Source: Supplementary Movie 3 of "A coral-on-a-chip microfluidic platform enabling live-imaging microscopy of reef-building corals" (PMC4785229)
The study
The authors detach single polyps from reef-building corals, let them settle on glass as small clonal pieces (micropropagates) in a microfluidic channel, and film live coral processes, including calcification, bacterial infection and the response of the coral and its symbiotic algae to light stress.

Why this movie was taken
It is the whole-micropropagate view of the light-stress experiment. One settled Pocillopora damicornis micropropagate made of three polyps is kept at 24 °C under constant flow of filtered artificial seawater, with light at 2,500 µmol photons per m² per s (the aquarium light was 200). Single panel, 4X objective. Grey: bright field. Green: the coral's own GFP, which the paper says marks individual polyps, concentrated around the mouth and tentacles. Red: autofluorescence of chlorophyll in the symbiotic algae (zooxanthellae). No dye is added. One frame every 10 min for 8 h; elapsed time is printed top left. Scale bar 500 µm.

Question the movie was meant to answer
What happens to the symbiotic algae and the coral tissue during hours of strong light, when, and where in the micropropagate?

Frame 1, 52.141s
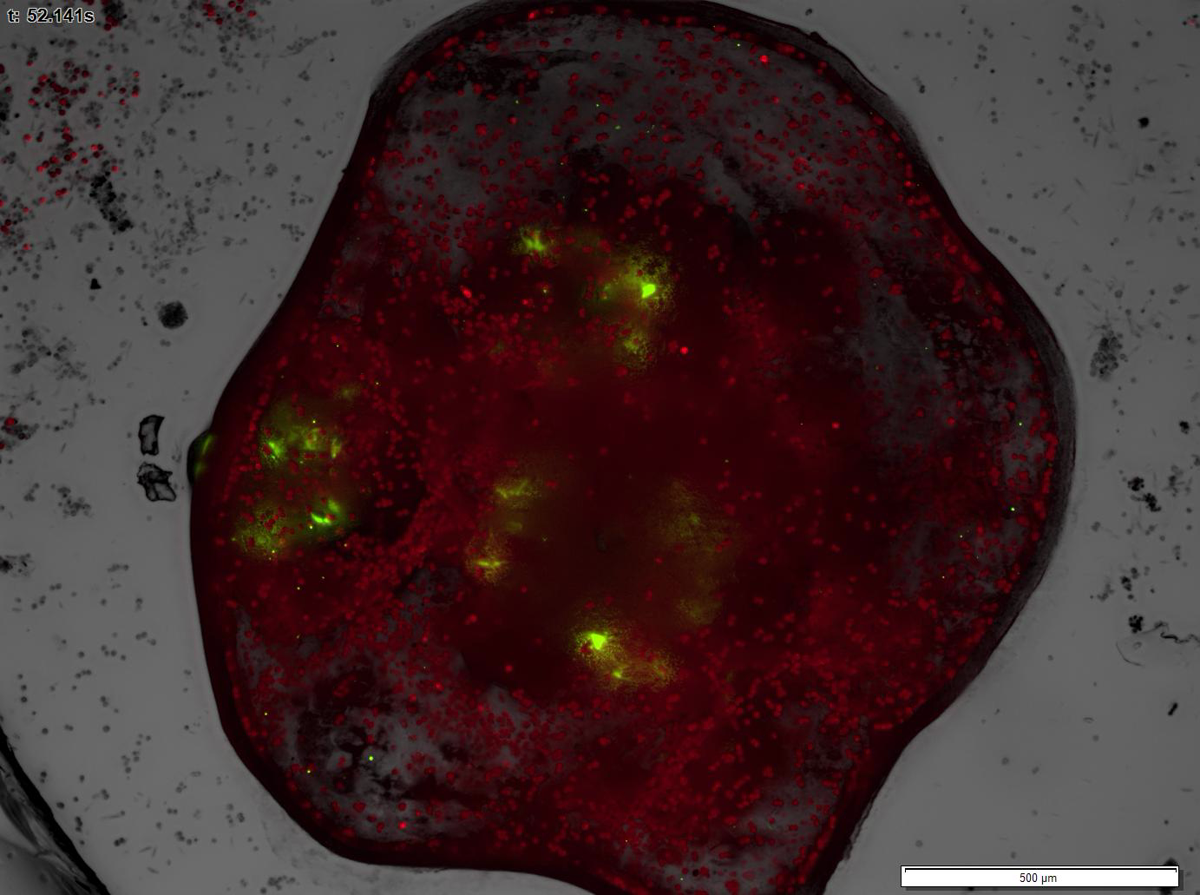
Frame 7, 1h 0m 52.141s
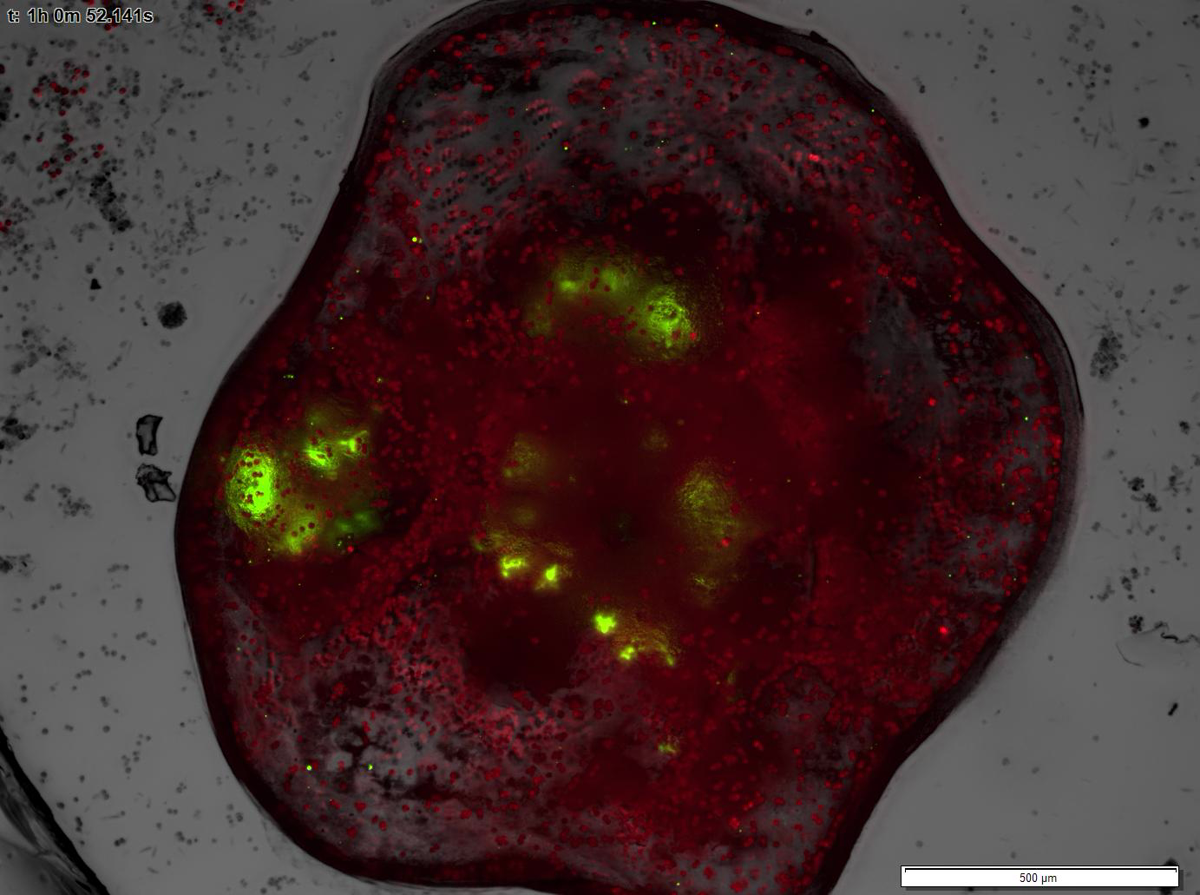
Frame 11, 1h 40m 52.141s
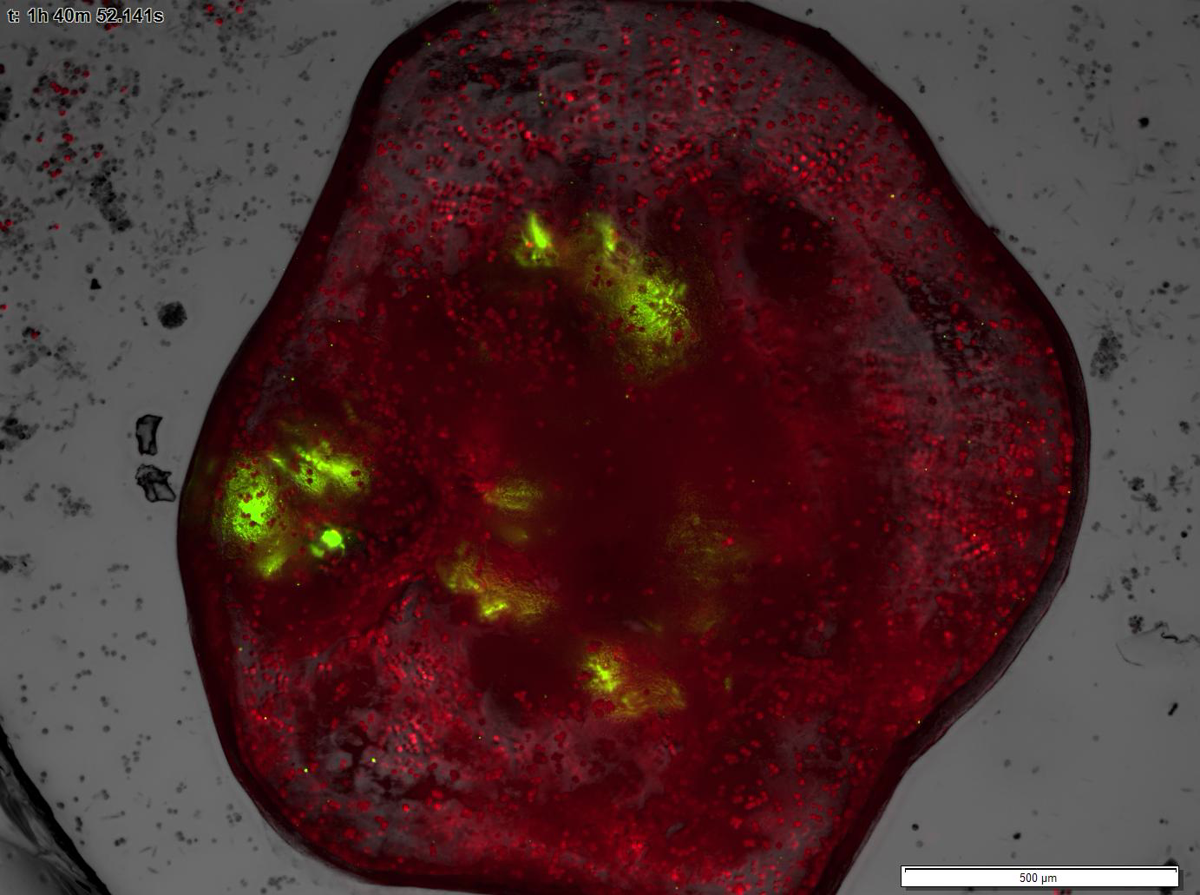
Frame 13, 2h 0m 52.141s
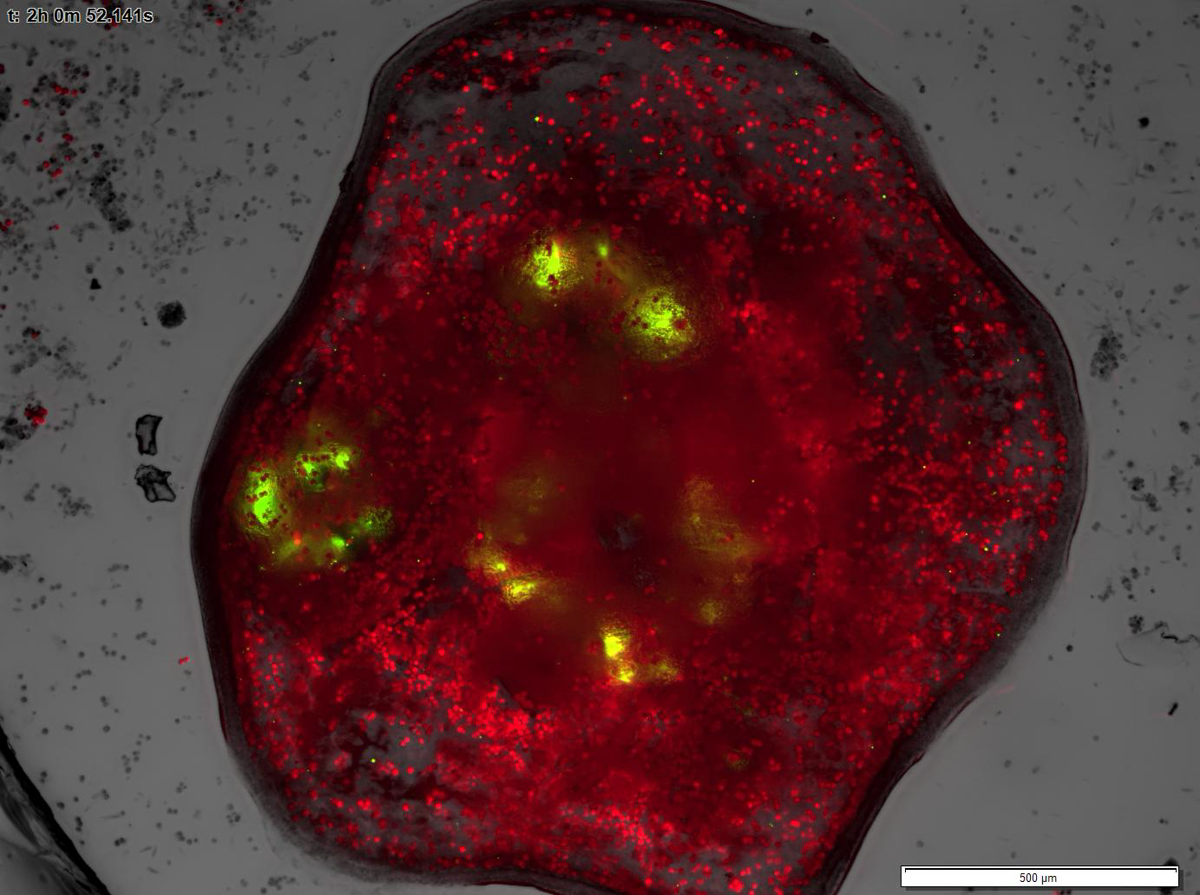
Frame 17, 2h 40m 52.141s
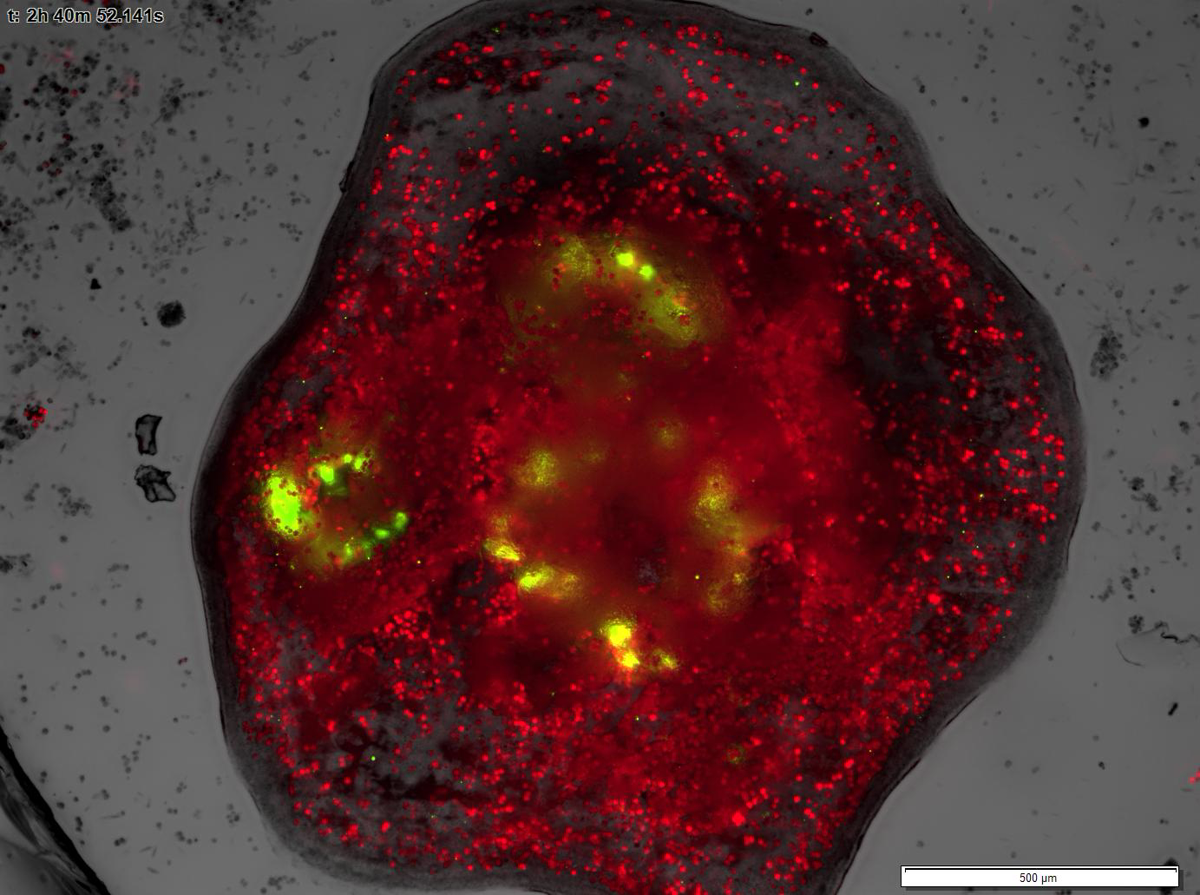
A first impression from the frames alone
Algal fluorescence dips, recovers, doubles and only then collapses. Seen: per the notes' measurements, chlorophyll fluorescence falls by nearly a fifth by 20-30 min, recovers by 1 h, reaches about twice its starting level at 2 h 10 min, and drops after 2 h 30 min. Known: excess light can engage heat-dissipating quenching, and fluorescence yield depends on how photochemistry and quenching compete. Photoinhibition alone often lowers yield, so a doubling needs explaining. Inference: relaxed or failing quenching, a state change, or antenna complexes uncoupling from reaction centres could raise emission before pigment is lost. If so, the rise is an early warning of bleaching. Changes in tissue packing and focus may add to it.

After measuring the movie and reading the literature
Coral algae brighten twofold before strong-light bleaching
Under very strong light the algae in one coral piece first dim by about a fifth, then glow about twice as brightly at two hours before fading, and the original paper already plots this exact curve.

The observation is real, and it is already a figure in the paper. In this one colony, algal fluorescence falls to 0.82 of its start at 30 min, is back to 1.0 at 40 min, reaches 1.98 at 2 h 10 min and declines from there. Excluding all green pixels gives a peak of 2.33. Of 766 algal positions marked at the start, 711 dim first and 564 later exceed 1.5 times their start.

What cannot be tested comes first: there is no dim-light control, no replicate colony, no depth stack and no lifetime or yield measurement. The cause of the rise is therefore inference.

Brighter algae, not just more algae in view, is the better reading. Detected spots double in contrast and gain 1.9-fold in integrated light by 2 h 40 min, while their number rises by a quarter and their halo-to-core ratio hardly changes. Tracking adds little: 37 of 47 loose tracks exceed 1.5x, but only 5 survive strict linking. Against it, tissue transmission and texture rise in the same period, and frames 11 and 14 contain duplicated algae, so the exact peak height is uncertain.

Algae-like cells lying on the glass outside the coral are a useful internal comparison, and they corrected my first draft. Their average only falls. One by one, however, 15 of 39 brighten by more than half over their earlier minimum, 11 of them above 1.5 times their start, at different times, and then go dark with their bodies still in place. A lamp change or coral movement cannot do that. The other 24 show no such flare, many having faded before 50 min, and what these cells are is unknown.

Supplementary Movie 4 repeats the rise in some cells: the marked alga jumps, but of only 3 algae I could follow, 1 exceeds twofold. It starts too late for the dip.

Fig. 4e is this same curve, with dip, recovery, doubling and collapse. The text reports the doubling, says algal loss is often preceded by elevated fluorescence, and suggests breakdown of photosynthesis. Light-induced antenna detachment in these algae is cited in papers I opened, but an intensity movie cannot choose between that, failed quenching and damaged reaction centres. The first reader's finding is thus published; the only unreported detail I found is the flaring of cells on the glass, which is preliminary.

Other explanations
1) Lamp, exposure or display drift: background steady and the mean of the glass cells falls while the colony rises; glass cells flare at different frames in one field, which a global gain change cannot do. 0.02.
2) Focus, tissue packing or thinning: for, colony transmission rises from 11 to 19 by frame 16, texture from 1.7 to 2.6, area by up to 5%, and frames 11 and 14 show ladder-like copies of algae, probably motion during a composite exposure. Against, integrated light per spot rises, halo ratio is nearly flat, and some cells on bare glass flare. Main cause 0.08; contributor 0.5, probably to the height of the peak.
3) Green bleed-through: masking raises the peak. 0.02.
4) More excitation per alga as neighbours shade less: for, transmission rises; against, unshaded glass cells flare too (15 of 39). Main cause 0.03; contributor possible.
5) Early dip: quenching, photoinhibition or photobleaching. 711 of 766 colony spots dip and the glass mean falls far further. Not separable here; about 0.6 for fast quenching, as colony signal returns within 20 min.

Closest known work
PMC4785229 (opened): same movie, same curve; nothing new is left in the stated finding. Not found there: flares of cells on the glass outside the coral. PMC4846871 (opened passages): says Symbiodinium light-harvesting complexes dissociate from reaction centres after photoinhibition, citing Hill et al. 2012 (not opened); same candidate mechanism, but a thermal gene-expression study. PMC3258252 (opened passages): quenching and photosystem activity in coral symbionts, cites light-induced antenna dissociation; no time-lapse of a rise. PMC3851020 (opened passages): P. damicornis at 2,007 umol and 25 C, fused thylakoids with oxidative damage; microscopy of damage, no fluorescence rise in passages read. PMC5258690 (opened passages) concerns the optical-feedback rival. PMC6592900 and PMC7181858 (opened passages): other on-chip imaging, no pre-loss brightening in the passages read.

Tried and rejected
First-draft claim that cells outside the coral do not double: rejected on single-cell count (15 of 39 flare, 11 above 1.5x start). First-draft claim of a shared 'rebound' outside: weak, 12 of 26 cells with signal, median 0.96. Drift, saturation and GFP bleed-through rejected. Autocorrelation test for duplicated algae failed to flag frames where they are visible, discarded. Frame-to-frame linking at 2 px joins only 11-20% of spots, with chance links about a quarter to a half of those, so timing of single jumps inside the colony is left open. Movie 4 tracking kept only 3 of 34 algae.

